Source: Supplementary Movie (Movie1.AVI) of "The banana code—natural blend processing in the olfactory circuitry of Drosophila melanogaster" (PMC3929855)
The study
The authors separate a banana headspace extract by gas chromatography (GC), deliver the compounds one after another to the antenna of a living female fly, and image calcium in input and output neurons of the antennal lobe (AL), the first olfactory neuropil.

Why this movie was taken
It shows the method applied to the input neurons. Olfactory sensory neurons express the calcium indicator G-CaMP1.6 under Orco-GAL4. Upper left: grey-scale delta F (fluorescence change) movie of the left and right AL; whether a calcium rise appears bright or dark is not stated. Lower left: a raw fluorescence image and an outline marking both ALs. Right: GC profile (counts against time, 3.5 to 8.5 min) with four named peaks; the sliding blue bar marks the current time in the run. Widefield imaging, 20x objective, 1 frame per second, 300 frames (5 min); the file plays repeated frames. No scale bar. The delta F panel is empty in the last frame.

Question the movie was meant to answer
Does fluorescence in the sensory neuron terminals change as individual compounds leave the GC, and if so, where and when?

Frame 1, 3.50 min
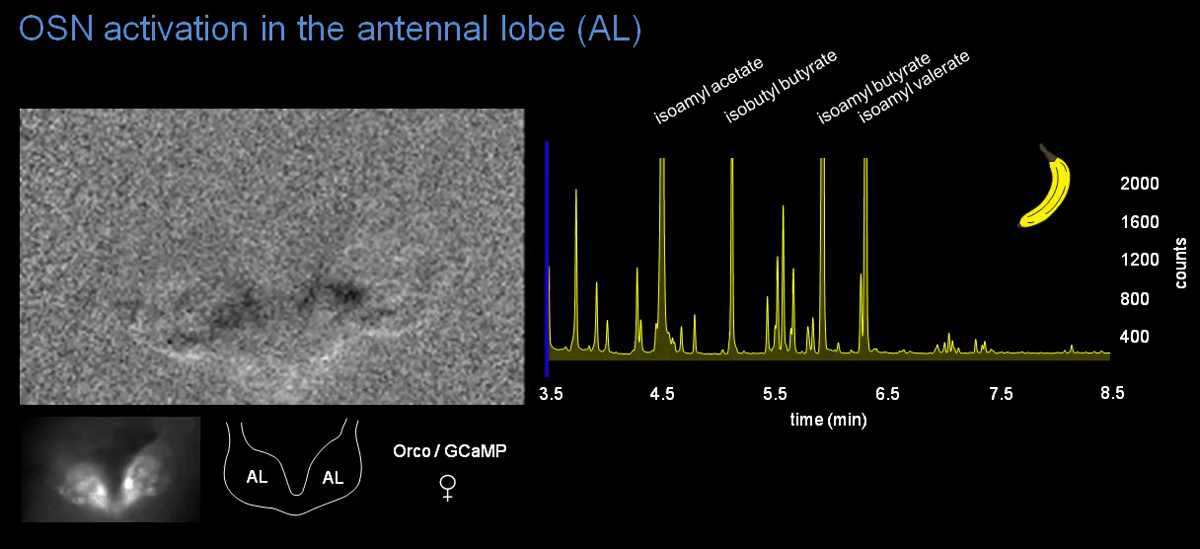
The axon terminals of olfactory sensory neurons carry the signal here, inside the paired antennal lobes. From other work, neurons in the antenna that share a receptor converge on the same glomerulus, and most project to both lobes. An odorant opens receptor–Orco channels, spikes travel to the terminals, and calcium enters there, driving acetylcholine release onto projection neurons and local interneurons. Orco-GAL4 places G-CaMP in most of these sensory neurons, so the raw image shows two lobes of rounded, unevenly bright glomeruli. Separating banana headspace by GC asks which glomeruli each compound recruits, instead of the blend at once.

The run is just beginning, and all four named esters are still to come. The terminals are not at a perfectly flat baseline: dark patches lie in both lobes, strongest in one, with a paler band along the lobes' lower margin. The paired patches could be glomerular calcium signals, perhaps from the compound whose peak is cut off at the start of the trace, or baseline drift. The pale band follows the tissue edge, so slight brain movement against the reference image is also likely to contribute. Since the sign of delta F is not given, only changes timed to later peaks can show which shade reports calcium entry.

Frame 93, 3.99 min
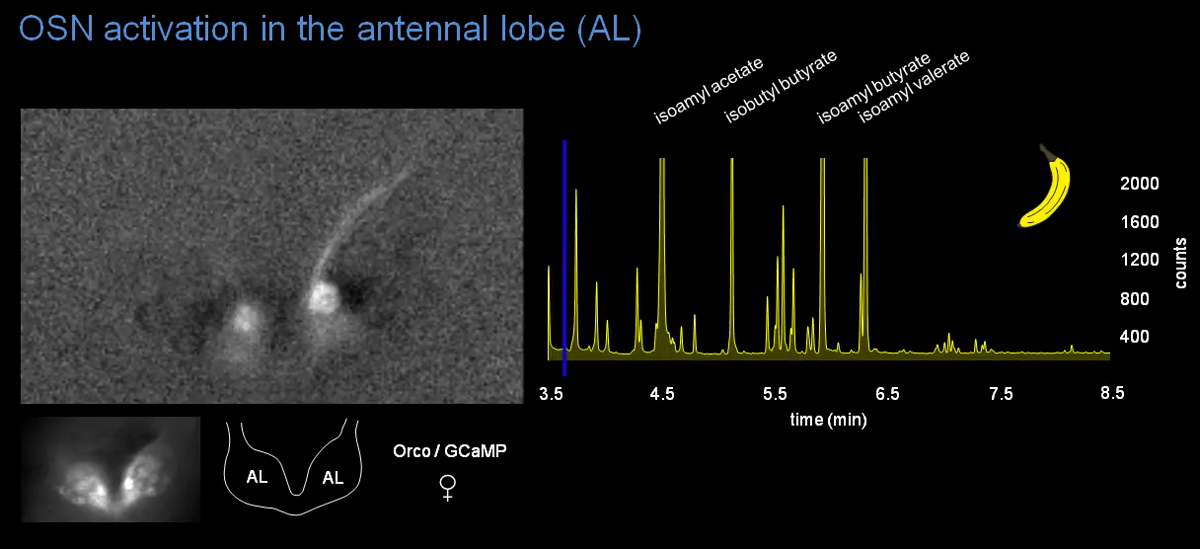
A small set of sensory neurons has fired strongly. Over about two seconds calcium has risen in one compact, near-medial spot in each lobe, at matching positions and probably a single glomerulus, and it is still climbing. This fits neurons sharing one receptor and projecting to both sides. The focal, mirrored pattern makes bright the likely sign for calcium entry. The softer glow below each spot may be deeper terminals or widefield blur.

By the time bar this is about 3.6 min, just before a very small bump on the GC trace near 3.65 min. A minor compound that the antenna detects better than the GC detector is therefore a plausible cause. The compound at the trace's start, arriving or acting with delay, and a spontaneous burst shared by sister neurons remain possible.

A curved strand running into the spot in one lobe, probably the antennal nerve, has brightened too. It did so about two seconds before the spots, while the terminals were still dark, so it does not simply report those axons firing and may have moved or come into focus. The dark tissue beside the strand-side spot has become darker relative to the image noise, so display scaling alone does not explain it; drift, movement or reduced firing could.

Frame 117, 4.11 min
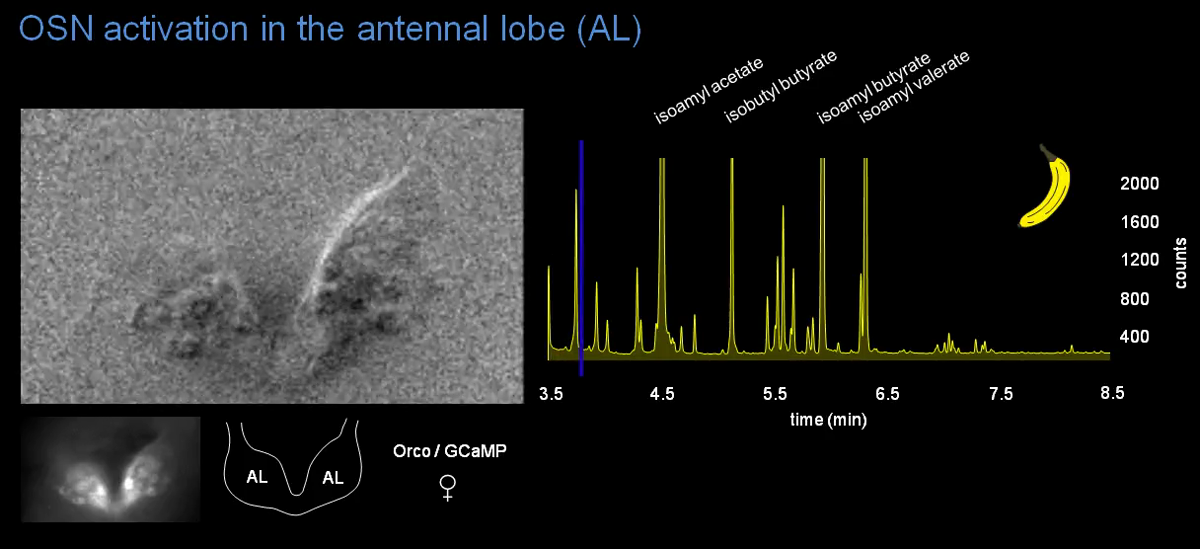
The medial glomerulus has gone quiet in both lobes, but not by one smooth decay. Its calcium signal dropped out for a second or two, came back at the same mirrored positions as the time bar reached the unnamed peak near 3.74 min, and was gone just after it. The return fits a second, brief odour response: receptors on these sensory neurons bind a short plume, spikes bring calcium into the terminals, and calcium is then cleared. At the height of it the tissue just lateral to the spots brightened on both sides for a single imaging step, so neighbouring terminals with another receptor were probably recruited as well. The first response sits on a much smaller bump of the trace, so both could be odour-driven, although spontaneous bursts, which would also appear on both sides, cannot be excluded.

The soft glow below the spots did not return on the strand side, so deeper terminals may have contributed differently.

The nerve strand stays bright while its spot is absent, which again separates it from the firing of these terminals. Displacement of the antennal nerve is likelier, since the fine light-and-dark relief across the lobes also suggests movement. That relief stands out partly because display scaling changes once the spots disappear.

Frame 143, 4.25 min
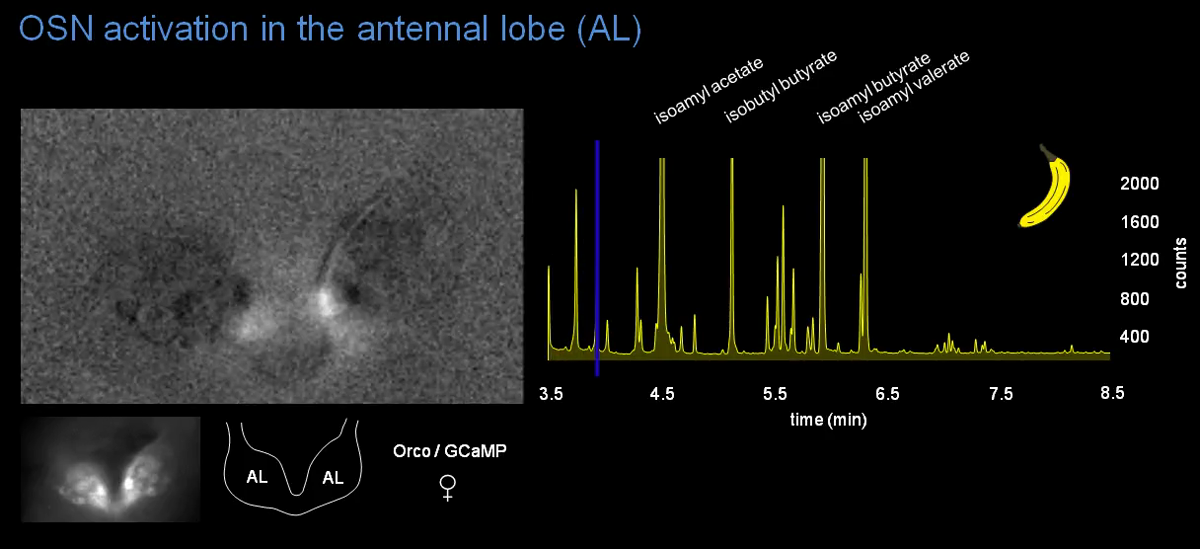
The paired medial glomerulus is active again, in repeated pulses. Its sensory terminals lit up for a second or two in both lobes near 3.83 min, nearly fell silent, then recovered about one second before the time bar reached the peak near 3.92 min and stayed bright there. The first pulse led a very small bump of the trace, near 3.87 min, by about two seconds. If the bar runs slightly behind the odour, both pulses could be responses to successive compounds; brief bursts shared by sister neurons on both sides, or intermittent odour reaching the antenna, could produce the same rhythm.

The signal now spreads below the spots and into the midline tissue, perhaps from neighbouring terminals or out-of-focus light.

Movement contributes too. The antennal nerve strand has turned from bright to dark, as expected if it shifts across its reference position. The darkness beside one spot could likewise be a displaced bright glomerulus, though inhibition of neighbouring terminals remains possible. Movement alone explains the compact, mirrored pulses less well.

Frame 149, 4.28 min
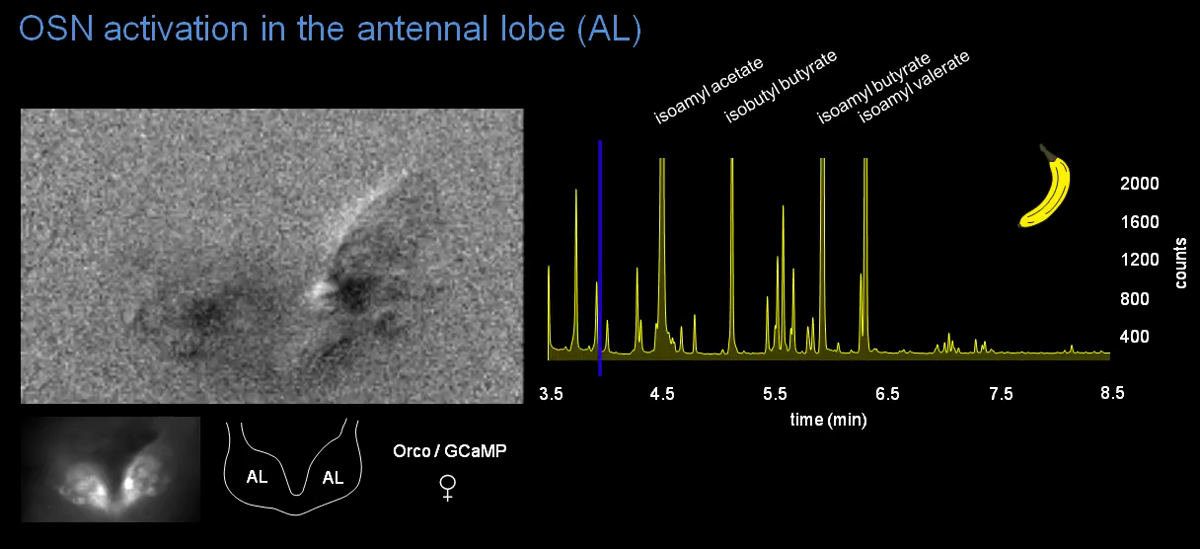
The medial glomerulus ended its pulse abruptly in both lobes. Its sensory terminals first gave two mirrored spots, with a softer glow below each, as the time bar crossed the small peak near 3.92 min. About a second or two later, one spot had vanished and only a small remnant remained in the other lobe, near where the antennal nerve strand enters. If this is calcium, firing stopped and the terminals cleared it quickly. Silence just after a peak repeats what happened at 3.74 min and supports an odour response, although intermittent bursting is still possible.

The nerve strand turned from dark to bright while the spots stayed on, then remained bright when they went out. This dissociation argues that movement alone does not make the spots, and that the strand is a poor readout of firing.

Dark patches now stand out in both lobes, partly through display rescaling; slight displacement or a fall in terminal calcium could also contribute. The earlier midline glow, already gone while the spots were bright, was probably not a sustained response of neighbouring terminals.

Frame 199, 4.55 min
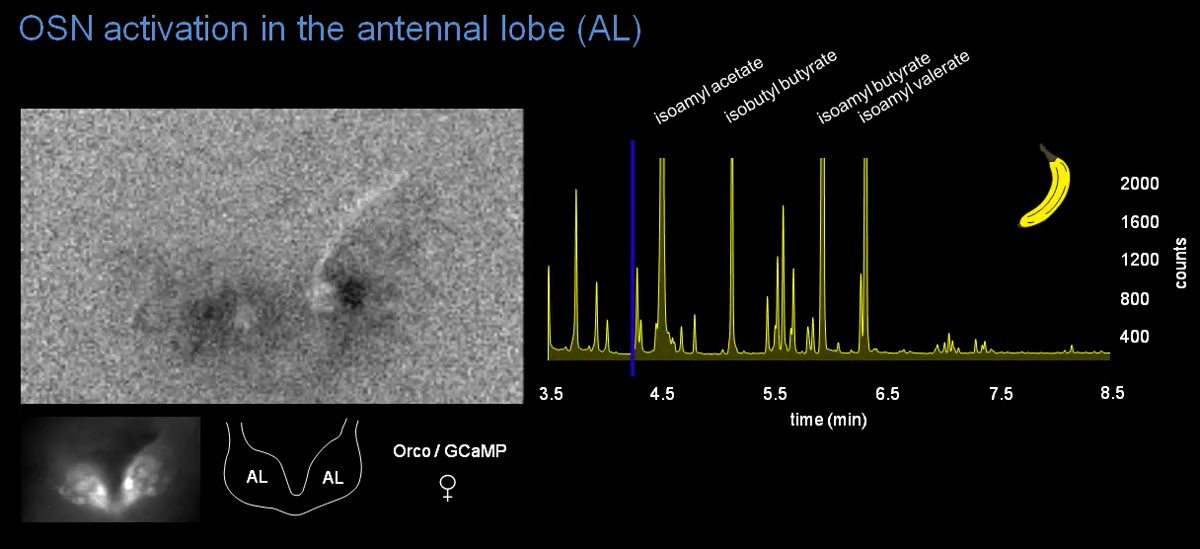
The sensory neurons recruit a different receptor class for a moment, then fall quiet while almost nothing leaves the GC. As the bar stood on the small peak near 4.03 min, a compact spot flashed in each lobe just lateral to and slightly below the medial glomerulus, with a weaker medial spot beside it on the nerve-strand side. The flash was strong for about one imaging step, with faint traces a second before and after. Its mirrored sites and its timing on the peak fit a brief odour response better than a movement.

Both lobes then lacked bright spots through the peakless stretch. Now weak spots mark the near-medial position on both sides, one to two seconds before the peak near 4.28 min. This could be the first compound reaching the antenna, if bar and odour arrival are slightly offset, or a spontaneous burst shared by sister neurons.

The medial tissue was darkest just after the flash and then recovered partly. Progressive bleaching would not recover, so a passing fall in terminal calcium, for example after-suppression of firing, or displacement is likelier. The nerve strand fades and returns while the spots are absent, which again favours movement for the strand.

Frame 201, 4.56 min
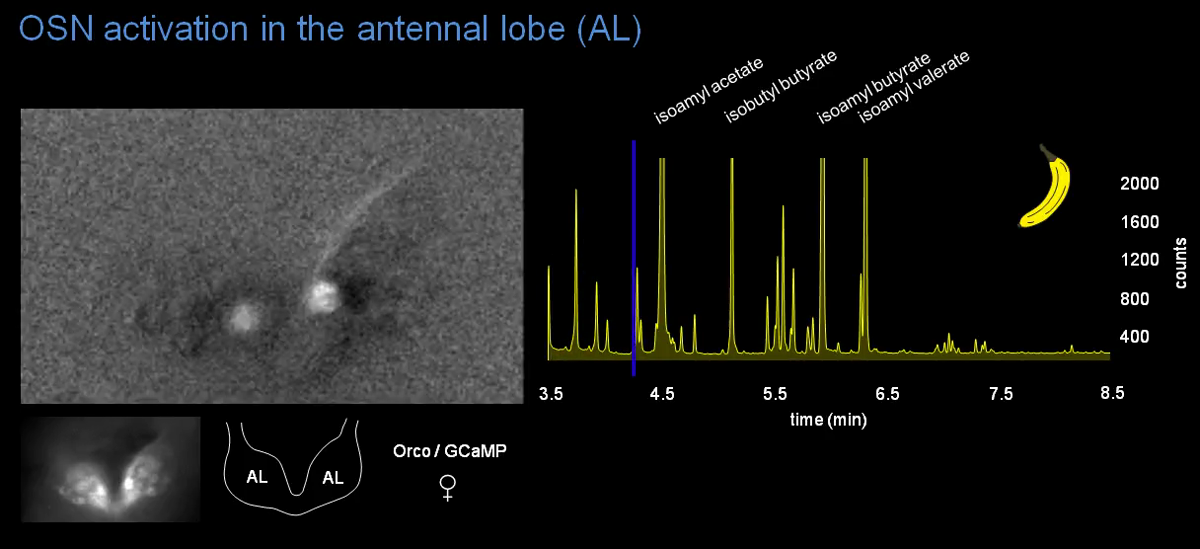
The sensory neurons of the medial glomerulus have gone from a weak signal to a strong one in about one imaging step, roughly a second. The faint pair of spots was therefore a real onset: both have become compact and bright at the same mirrored positions. Such a steep rise suits a synchronous spike volley that opens calcium channels in the terminals of neurons sharing one receptor. The spot on the nerve-strand side is brighter, perhaps because that glomerulus lies nearer focus or holds more G-CaMP.

The time bar is still a second or two short of the 4.28 min peak. The signal also rose before the 3.92 min peak, so a small timing offset between bar and odour could explain both, but a spontaneous shared burst remains possible.

The dark patches hold their places beside the spots and only lose contrast as the display rescales, so this burst adds no evidence for inhibition of neighbouring terminals. The nerve strand was already bright before the rise, again unlinked to firing.

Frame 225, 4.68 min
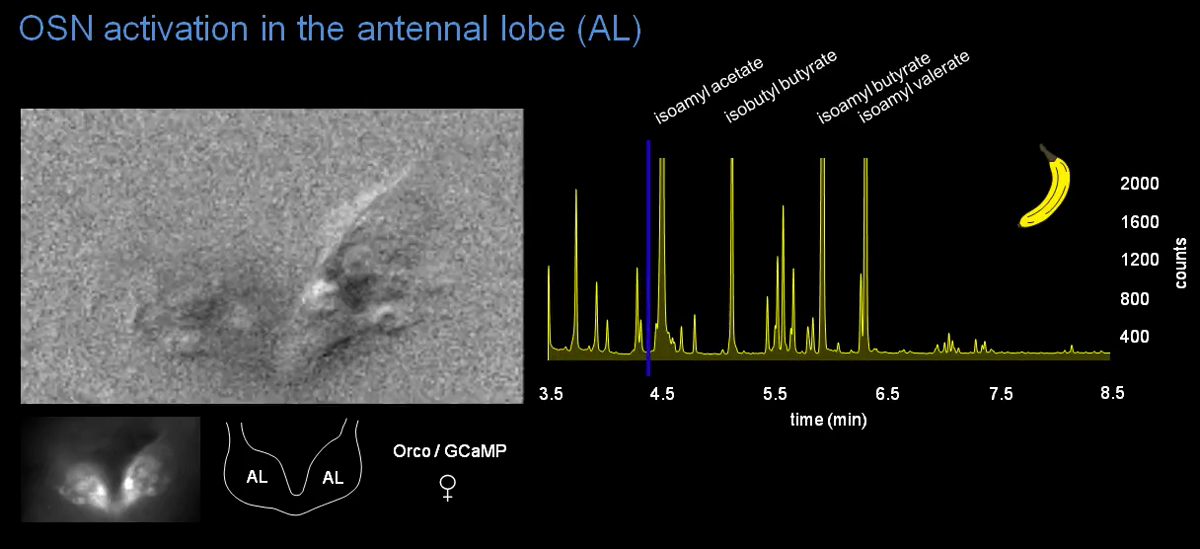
The sensory neurons have recruited a second glomerulus, so activity has gone from one mirrored pair to two. While the medial terminals stayed bright, a patch farther out and lower in each lobe appeared faintly about a second before the first of the twin peaks near 4.3 min. It strengthened over about five seconds as the bar crossed both peaks, then faded. The medial pair began to wane while the new pair was at its brightest. Within another two seconds or so both were reduced to remnants, suggesting the volley ended and the terminals cleared their calcium.

The delay could mean two compounds, each binding a different receptor, or one compound that reaches the threshold of the medial neurons first. A second pair timed to the peaks strengthens the odour reading over spontaneous bursts, at least here, and supports bright as calcium entry.

The nerve strand brightened and broadened during the response but outlasted it, so axonal calcium may add to displacement. Isoamyl acetate is still ahead.

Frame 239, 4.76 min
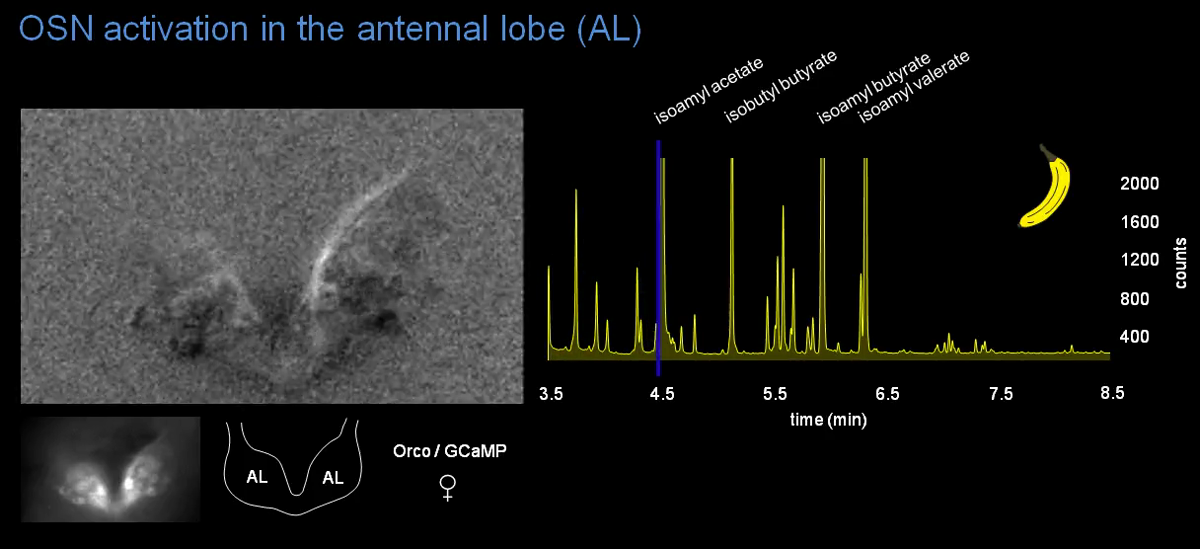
The sensory terminals finish their last response, and a new small group fires as the bar climbs the foot of the isoamyl acetate peak. The medial remnant on the nerve-strand side outlasts its partner by a second or so, perhaps because it began brighter, and then disappears too. A compact spot then appears higher and farther out in the lobe on the strand side, with a weaker rise at the matching place opposite. It lasts about one imaging step, near the small shoulder at 4.47 min, so a minor compound just ahead of isoamyl acetate may have reached another receptor class.

In the latest image the medial sites are already lifting out of their darkness on both sides, more strongly beside the strand, which may be the start of the isoamyl acetate response. The nerve strand sharpens and brightens, and a pale arc appears along the upper medial part of the opposite lobe. This could be calcium entry in incoming axons, but pale upper edges over dark lower patches also fit a brain shift.

The second pair's sites have turned from pale to dark in both lobes. Silencing after the response, for example GABA-mediated presynaptic inhibition known from other work (PMC4994068), is possible, but displacement is at least as likely.

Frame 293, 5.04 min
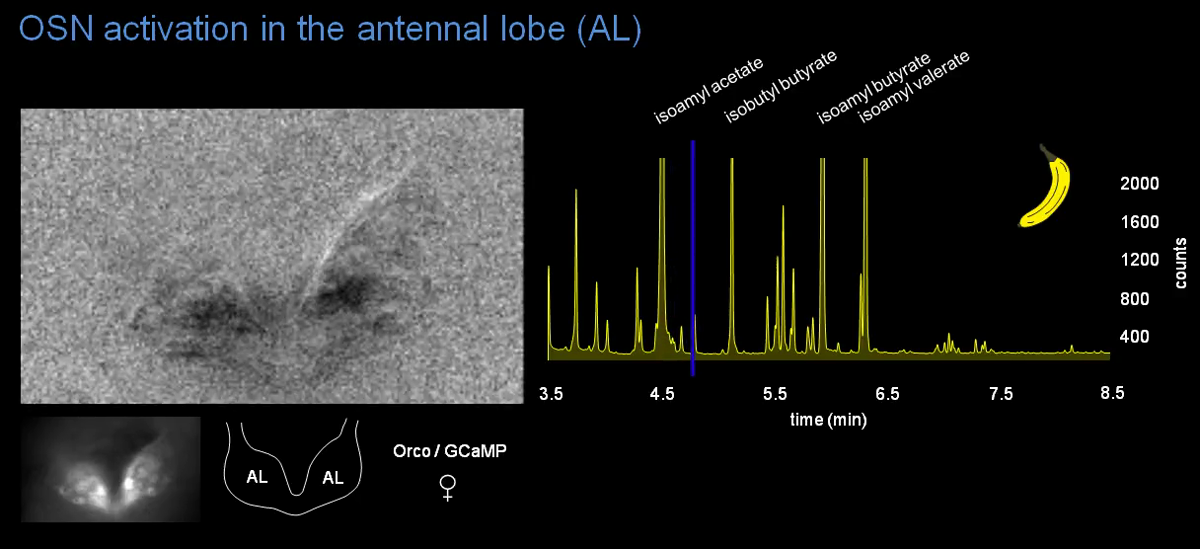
Isoamyl acetate leaves the GC, and the sensory terminals answer briefly with more than one glomerulus. As the bar reached the peak, the medial pair lit up in both lobes, and about a second later the neighbouring pair just lateral to it brightened too, for about one imaging step. All of this was gone about three seconds after it began. The large peak evokes no longer a response than small ones did, so GC counts predict the duration of these neurons' output poorly.

A compact spot then flashed higher and farther out beside the nerve strand, with a faint partner opposite, in the tail of the peak. A softer glow spread around the strand for several seconds without a matching rise opposite, and the fine relief blurred with it, so a focus shift explains most of that glow.

The same higher, outer pair returned in both lobes on the small peak near 4.68 min, stronger beside the strand, and faded over about three seconds. Its mirrored sites and timing make an odour response likely, with movement adding to it. These neurons had also flashed at the foot of isoamyl acetate, while the medial pair stayed mostly silent here, so the two groups are tuned differently.

The current dark patches, including the medial sites, fit lowered terminal calcium or displacement. The bar is only now reaching the small peak near 4.79 min.

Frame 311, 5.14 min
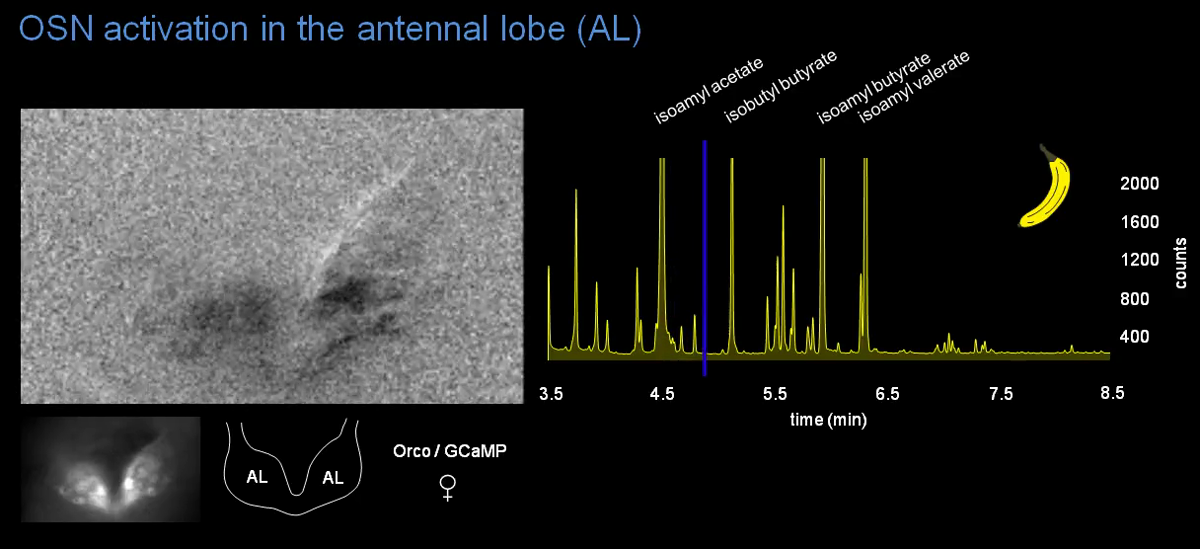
A small set of sensory terminals answers the minor compound near 4.79 min. As the bar crossed that peak, two neighbouring pairs brightened at mirrored sites. One is the low lateral glomerulus recruited at the twin peaks; the other is the intermediate pair, lying between it and the medial glomerulus, that flashed at 4.03 min. Both faded within about two to three seconds. The medial glomerulus stayed dark, so these groups of neurons appear to be tuned differently. The signals are weak and came with fine relief that suggests movement, but a shift would not be expected to pick out the same two glomeruli on both sides.

The terminals then fell silent in the peakless stretch. When the relief smoothed out and the nerve strand faded, broad dark areas remained over both medial regions, so sharp-edged displacement alone explains them less well. They are no darker than they were near 4.1 min, which argues against steady bleaching of G-CaMP and leaves lower resting calcium or a slow focus drift. The strand's return without any spot again points to movement. Isobutyl butyrate is still ahead.

